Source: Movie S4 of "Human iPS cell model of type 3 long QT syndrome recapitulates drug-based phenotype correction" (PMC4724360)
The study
The authors make human induced pluripotent stem cells (hiPSCs) from a patient with type 3 long QT syndrome, who carries a heterozygous SCN5A sodium channel mutation (p.R1644H), and from an unrelated healthy donor (wild type, WT). They direct both lines towards heart muscle cells, then study their electrical behaviour and their responses to sodium channel inhibitors.

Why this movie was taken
It is part of the basic characterization of the WT control line. It films a cluster obtained by plating clumps of undifferentiated WT hiPSCs onto a confluent layer of END-2 feeder cells, one of two cardiac differentiation methods used. No drug treatment is mentioned. The movie is a single greyscale view with no labels; no fluorescent marker is mentioned for it. The imaging method, age of the culture, frame interval, playback speed and scale are not stated. The file has 54 frames.

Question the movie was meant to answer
What behaviour, if any, does a cluster derived from WT hiPSCs show after differentiation on END-2 feeders, and where in the field is it seen?

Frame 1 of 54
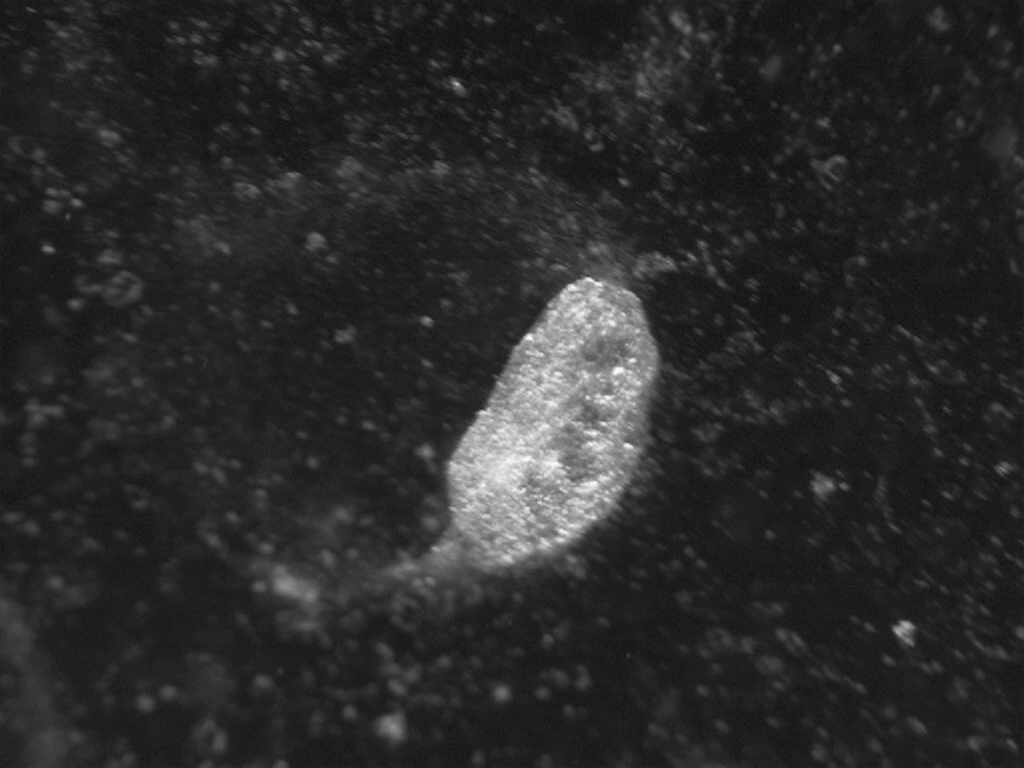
The hiPSC-derived cells have built a compact, three-dimensional tissue on the END-2 layer, a smooth-edged, elongated cluster anchored by a tapering strand at one end and a fainter fringe at the other. With no label, contrast probably comes from scattered light: the dense, many-layered cluster scatters strongly, while the thin feeder layer stays dark apart from scattered grains that are probably rounded cells or debris. The patchy darker areas within the cluster may be thinner tissue or cavities, but cell types cannot be told apart here.

END-2 cells are visceral endoderm-like, and in other work their secreted factors, together with low-insulin or serum-free conditions, steer part of a pluripotent clump towards cardiomyocytes. In such cells, sodium current through Nav1.5, the SCN5A product, helps drive the action potential upstroke; calcium then enters through L-type channels, triggers release from the sarcoplasmic reticulum and activates the sarcomeres. Immature cardiomyocytes often pace themselves, and gap junctions let them contract together.

The movie tests whether this healthy control cluster does so, and whether all of it or only a part moves. One still frame cannot distinguish rest from contraction, so this shape is only the reference; the anchoring strand would reveal any pull on the surroundings.

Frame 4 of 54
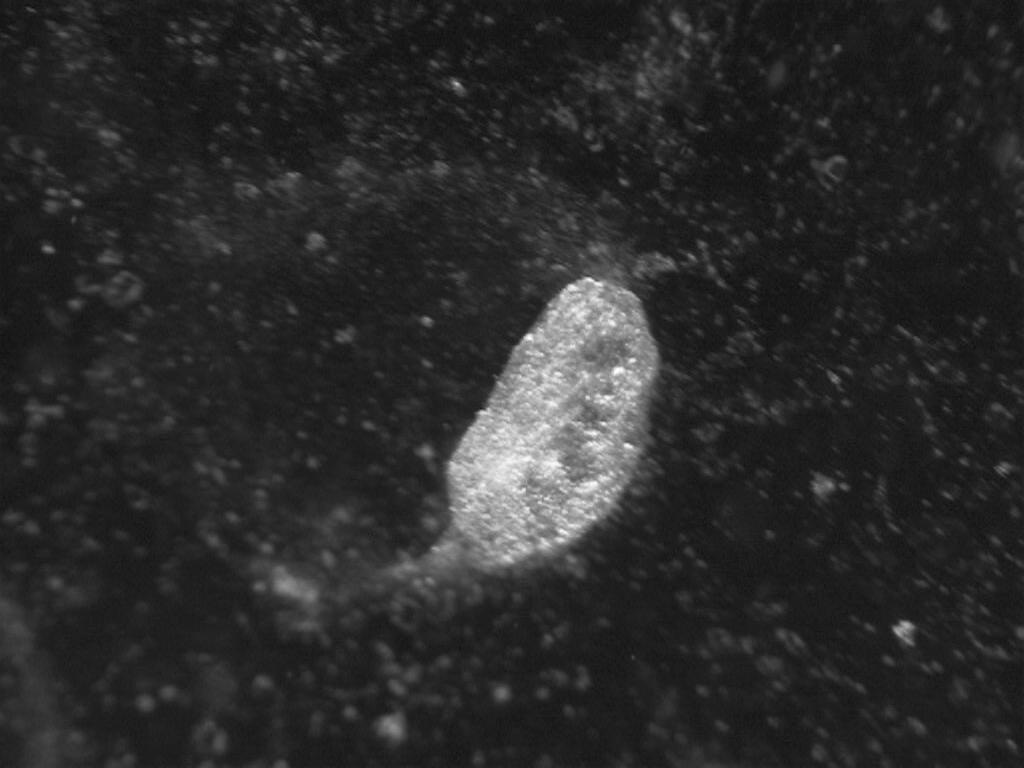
The cluster stays mechanically quiet over these four frames: its outline, its internal grain and the tapering strand hold their positions, and the surrounding feeder layer is not tugged. No part of the tissue is therefore visibly shortening or relaxing, and the first frame's shape is better supported as a resting state, since a contraction caught midway would probably have changed from frame to frame.

If the cluster contains cardiomyocytes, this could be the pause between beats. In immature cardiomyocytes studied elsewhere, cytosolic calcium is low during this pause and the sarcomeres are relaxed, while pacemaker current and spontaneous calcium release slowly bring the membrane toward threshold, none of which would show as movement here. A cluster without working contractile cells would look the same, and because the frame interval is unknown, so short a stillness cannot separate the two.

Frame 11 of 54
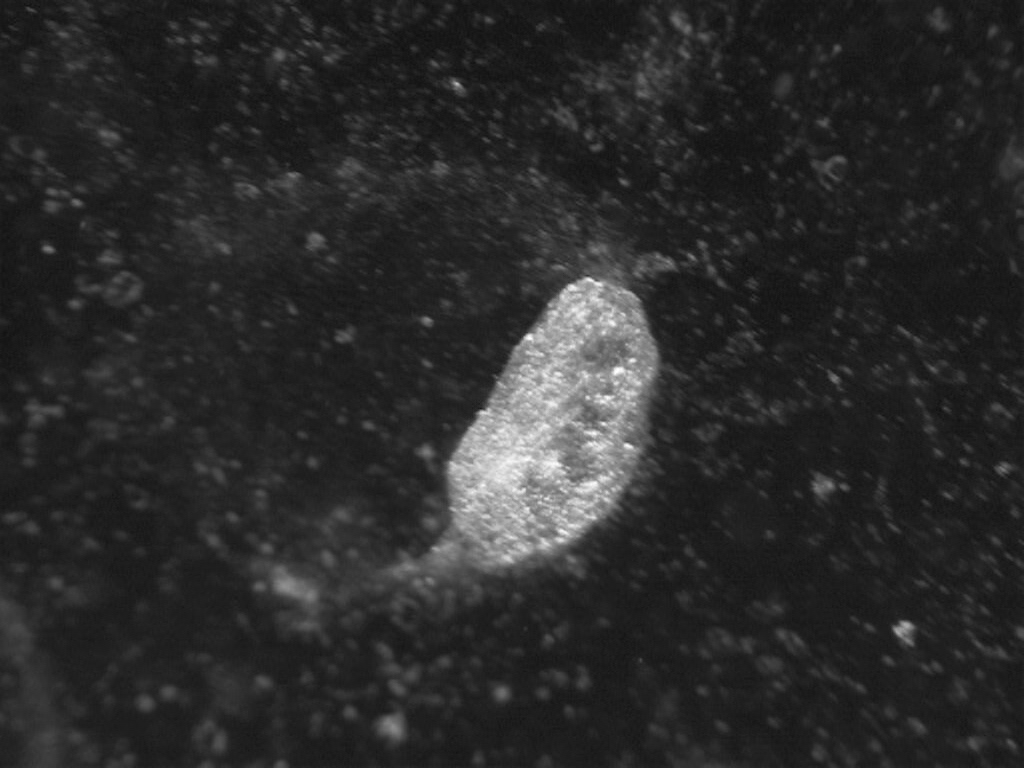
The cluster remains mechanically at rest. Its rim, internal grain and anchoring strand keep their positions from frame 4 to frame 11, and the feeder layer beside it is not drawn inward. No group of cells in the cluster is therefore generating enough shortening to deform the tissue visibly, and the resting shape now holds across eleven frames.

A few blurred bodies away from the cluster, most clearly at the field's edge on the side opposite the strand, shift slightly while the sharp grains around them stay put. They are probably loose cells or debris drifting in the medium above the layer. A contraction transmitted through the feeder cells would instead move attached neighbours, most strongly near its source.

The longer stillness argues against beating faster than this interval, unless the contractions are too small or too brief to be caught. A slow pacemaker with a long diastolic pause still fits, as does a cluster that does not contract.

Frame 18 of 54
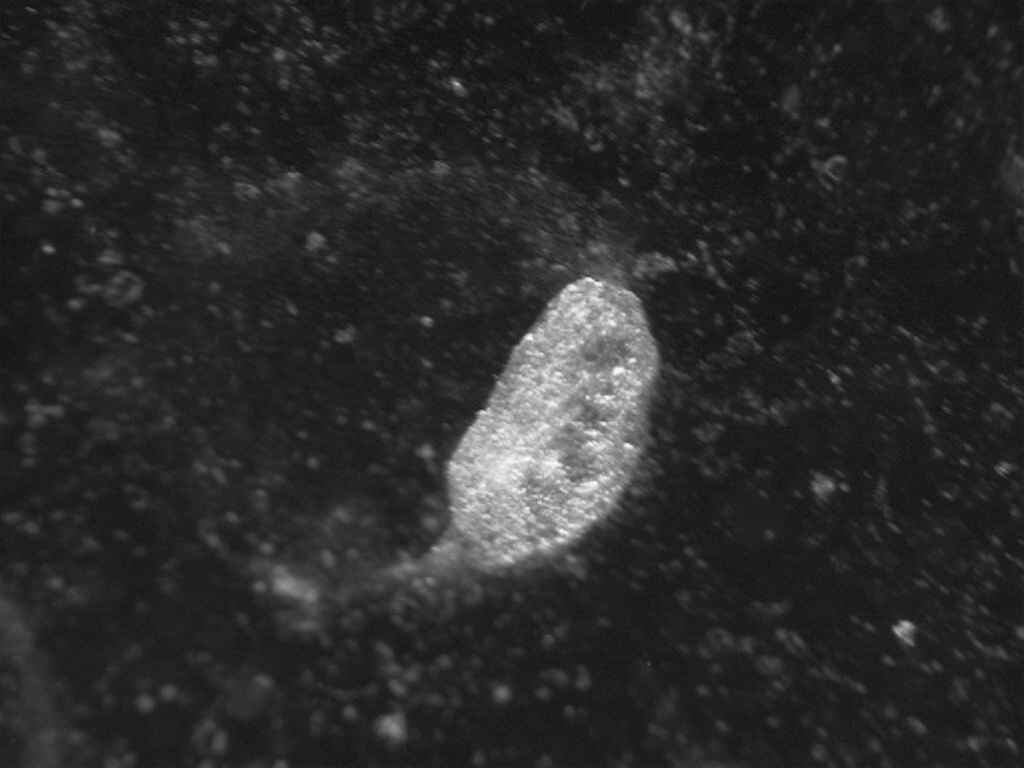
The cluster still does no visible mechanical work. From frame 11 to frame 18 its rim, its internal grain, the tapering strand and the fringe at the opposite end all hold their places, so neither the whole tissue nor a recognisable part of it shortens. The feeder layer beside it, with its sharp grains, is not pulled either.

The only movement is among the blurred, out-of-focus bodies away from the cluster, which creep slowly onward without returning. A beat would displace attached tissue quickly and then let it recoil, so this one-way creep supports the earlier reading of loose cells or debris carried by a weak current in the medium.

Eighteen frames of rest, a third of the movie, leave the same two possibilities: a long diastolic pause, or no contractile tissue strong enough to deform the cluster. Stillness also cannot exclude electrical activity or calcium transients too weak to produce visible shortening.

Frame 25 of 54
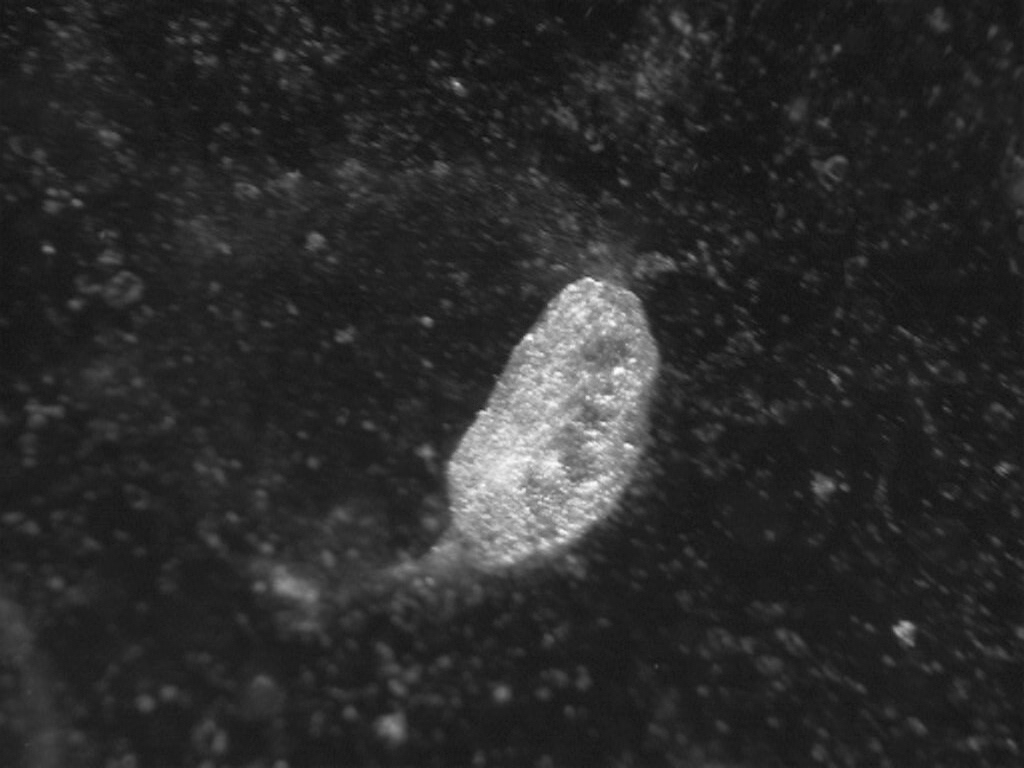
The cluster remains mechanically silent to nearly the halfway point of the movie. Its rim, internal grain and both attachments keep their places from frame 18 to frame 25, and the feeder layer next to it is not pulled. There is no sign of even a local patch of tissue shortening and recoiling.

The out-of-focus bodies away from the cluster, including one beyond the strand and those on the far side, again shift a little in one direction while attached grains beside them stay fixed. This further supports passive drift in the medium over cell-driven pulling.

If cardiomyocytes are present, they are probably still in diastole, with too little cytosolic calcium to engage the sarcomeres. In other hiPSC-derived cardiomyocytes a contraction and relaxation typically lasts some hundreds of milliseconds, so whether one could slip between frames depends on the unstated frame interval. Absence of contractile tissue remains equally compatible with this stillness.

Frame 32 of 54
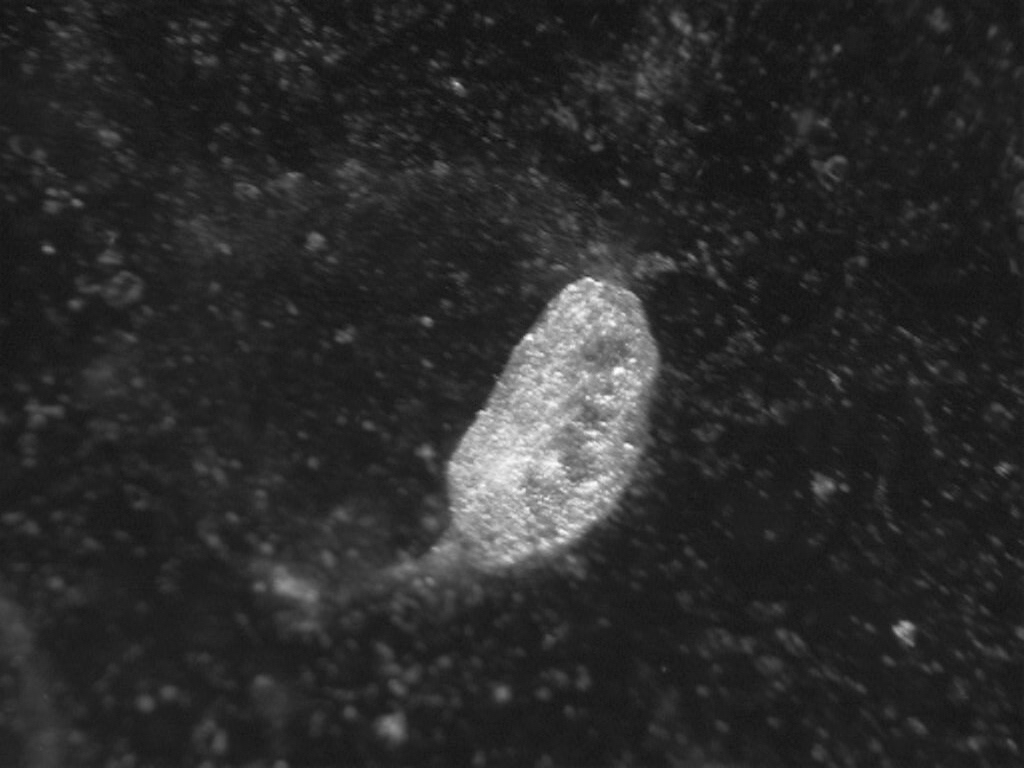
The cluster continues to do no visible mechanical work. From frame 25 to frame 32 its rim, its internal grain, the strand and the fringe at the opposite end keep their places, and no patch of tissue shortens and recoils. The feeder cells next to it are not pulled.

Only a few out-of-focus bodies away from the cluster creep slightly further, including one beyond the strand and one on the far side, while sharp grains close to them stay fixed. This still fits loose material carried passively in the medium, not force transmitted from the tissue.

With well over half the movie now spent at rest, frequent, strong beating of the whole cluster is increasingly unlikely unless the sampled interval is very short. A slow pacemaker in a long diastolic pause, or a cluster without enough contractile tissue to deform itself, both remain possible.

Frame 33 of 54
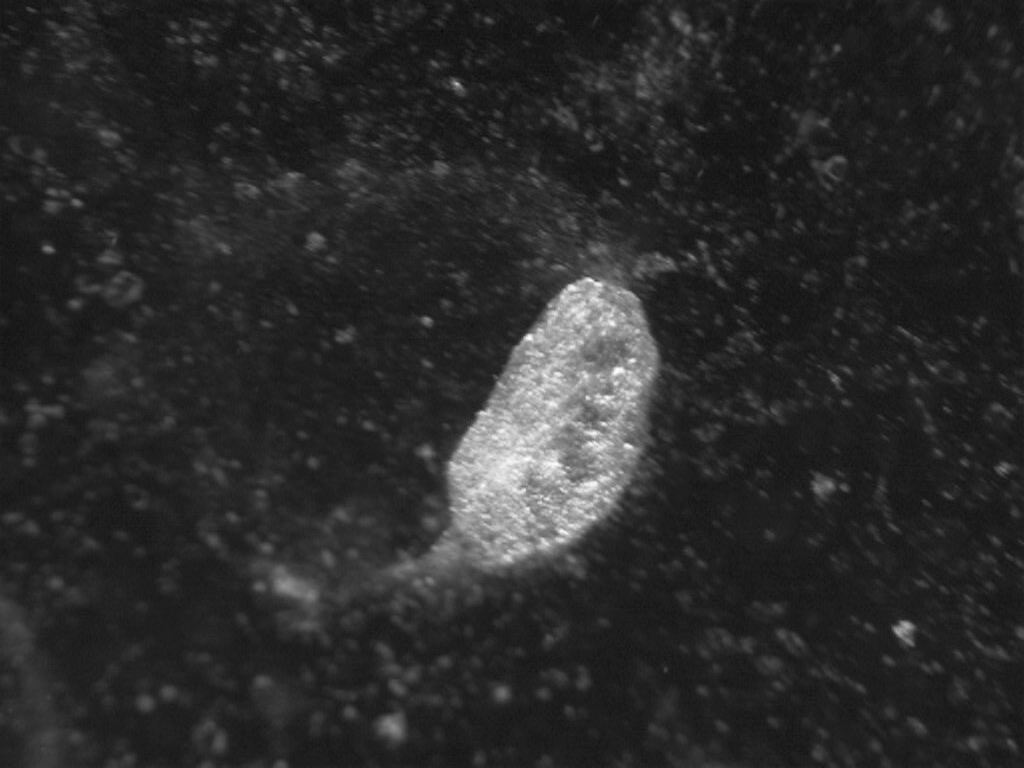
The cluster probably begins to contract in this single frame step, though so faintly that its outline hardly changes. The fringe end shifts very slightly inward along the long axis, and the root of the strand is drawn a trace toward the body of the cluster, so the two ends start to approach each other. The shortening is only about 0.2% of the cluster's length, but it exceeds the variation of the preceding frames and is shared by neighbouring grain. The feeder layer away from the attachments does not move.

A shared inward shift from both ends is what the first cross-bridge tension would produce if an action potential had just reached coupled cardiomyocytes and their calcium were starting to rise. Neither the voltage nor the calcium is reported here, so that cause is inferred from the movement. So small a displacement could still be a passive twitch of the tissue; growth over the next frames and then recoil would be needed to call it a beat.

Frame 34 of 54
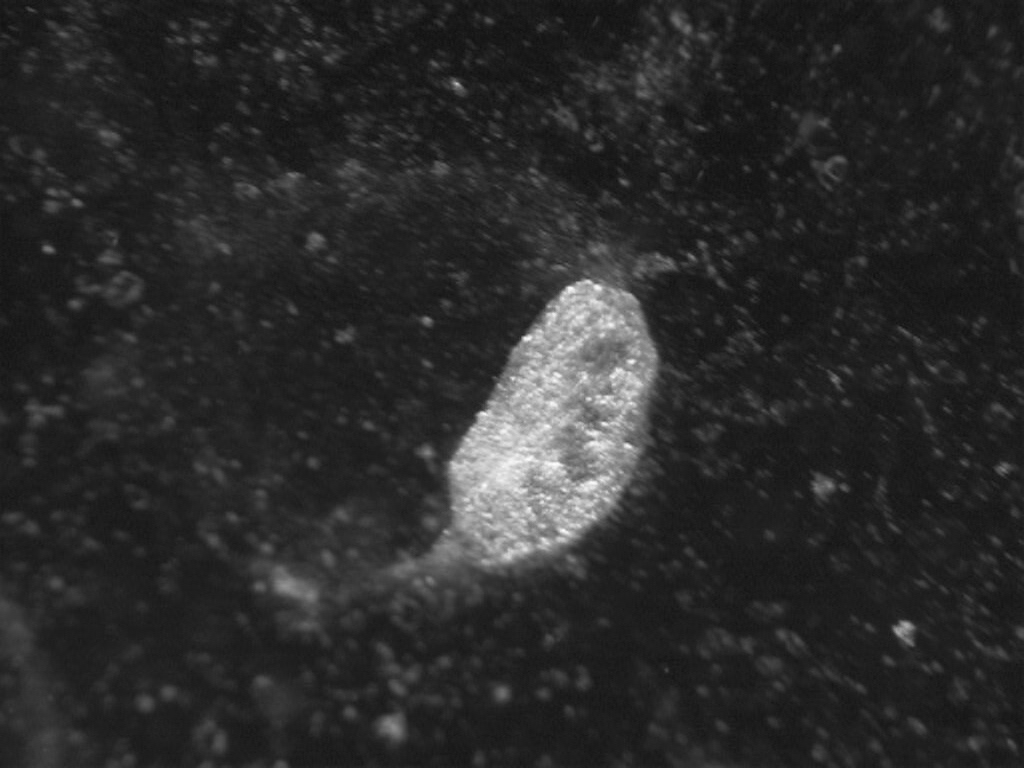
The cluster is now clearly contracting, with its two ends drawn toward each other. In this single step it shortens by a little over 1% of its length: the fringe end moves inward along the long axis, and the tissue at the strand end moves up toward the middle, while the middle itself hardly shifts along that axis. The flank above the strand edges in, and the strand's root is pulled toward the cluster. Grains on the feeder layer a short way off stay fixed, so neither stage movement nor fluid drift explains it.

Underneath, an action potential has probably spread through gap-junction-coupled cardiomyocytes, and the resulting calcium rise is engaging their sarcomeres. Both ends start within about half a frame of each other, which fits fast electrical spread, although this sampling is too coarse to locate the pacemaker. Neighbouring non-contractile tissue could be moved passively, so the moving area need not all be cardiomyocytes.

The strand carries some of the force, because its root yields while its middle barely moves. Recoil is still needed to confirm a beat.

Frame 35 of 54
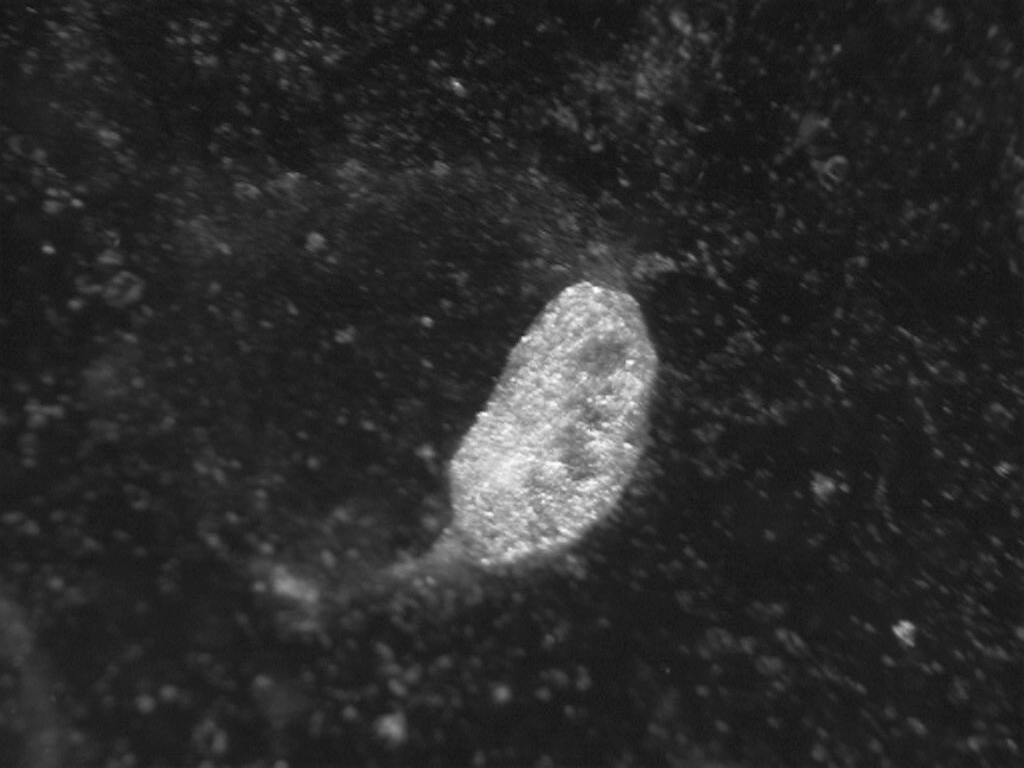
The cluster is still contracting, and shortening has nearly doubled in one frame to just over 2% of its length, which makes a beat far more likely than a stray flicker. The fringe end is drawn furthest inward, but the strand end also moves clearly toward the middle, and the flank above the strand and the flank beside the uppermost darker patch both edge in. The lower part of the patchy flank moves much less. Near the fringe end, the opposite flank bulges slightly outward, as expected when nearly incompressible tissue shortens.

Shortening that builds over successive frames fits calcium-activated sarcomeres still developing tension in electrically coupled cardiomyocytes. Both ends converge on a middle that barely moves along the long axis, so force is probably generated through much of the cluster's length; whether every moving region is contractile, or some is only dragged by its neighbours, cannot be told.

The strand's root is pulled a little further toward the cluster, while its middle and distal parts stay almost in place, so it behaves as a compliant anchor. No recoil has appeared yet.

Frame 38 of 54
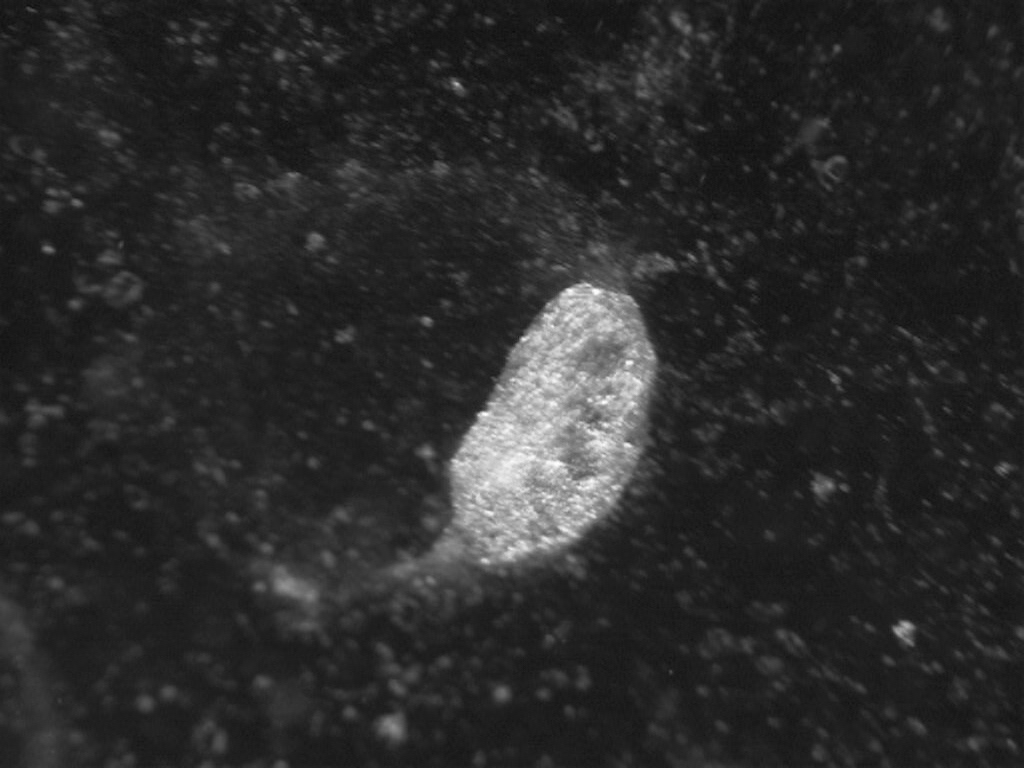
The cluster completes its contraction and reaches its shortest form at about frames 37 and 38. From frame 35 the last quarter or so of the shortening is added, mostly by frame 36, and the length ends about 3% below rest. The fringe end settles further inward, the tissue at the strand end moves further toward the middle, and the strand's root is drawn slightly more toward the cluster before it begins to ease by frame 38. The feeder layer farther away stays put.

A fast onset that slows to a brief plateau fits a beat approaching peak force, where sarcomere tension is probably balanced by the tissue's stiffness and its attachments. In other cardiomyocytes, calcium is then already being returned to the sarcoplasmic reticulum by SERCA and extruded by sodium–calcium exchange, but mechanical relaxation lags behind.

No general recoil has appeared, so a full contraction–relaxation cycle remains unproven. A lasting passive shift would also look like this, though convergence of both ends on the middle makes whole-cluster drift unlikely.

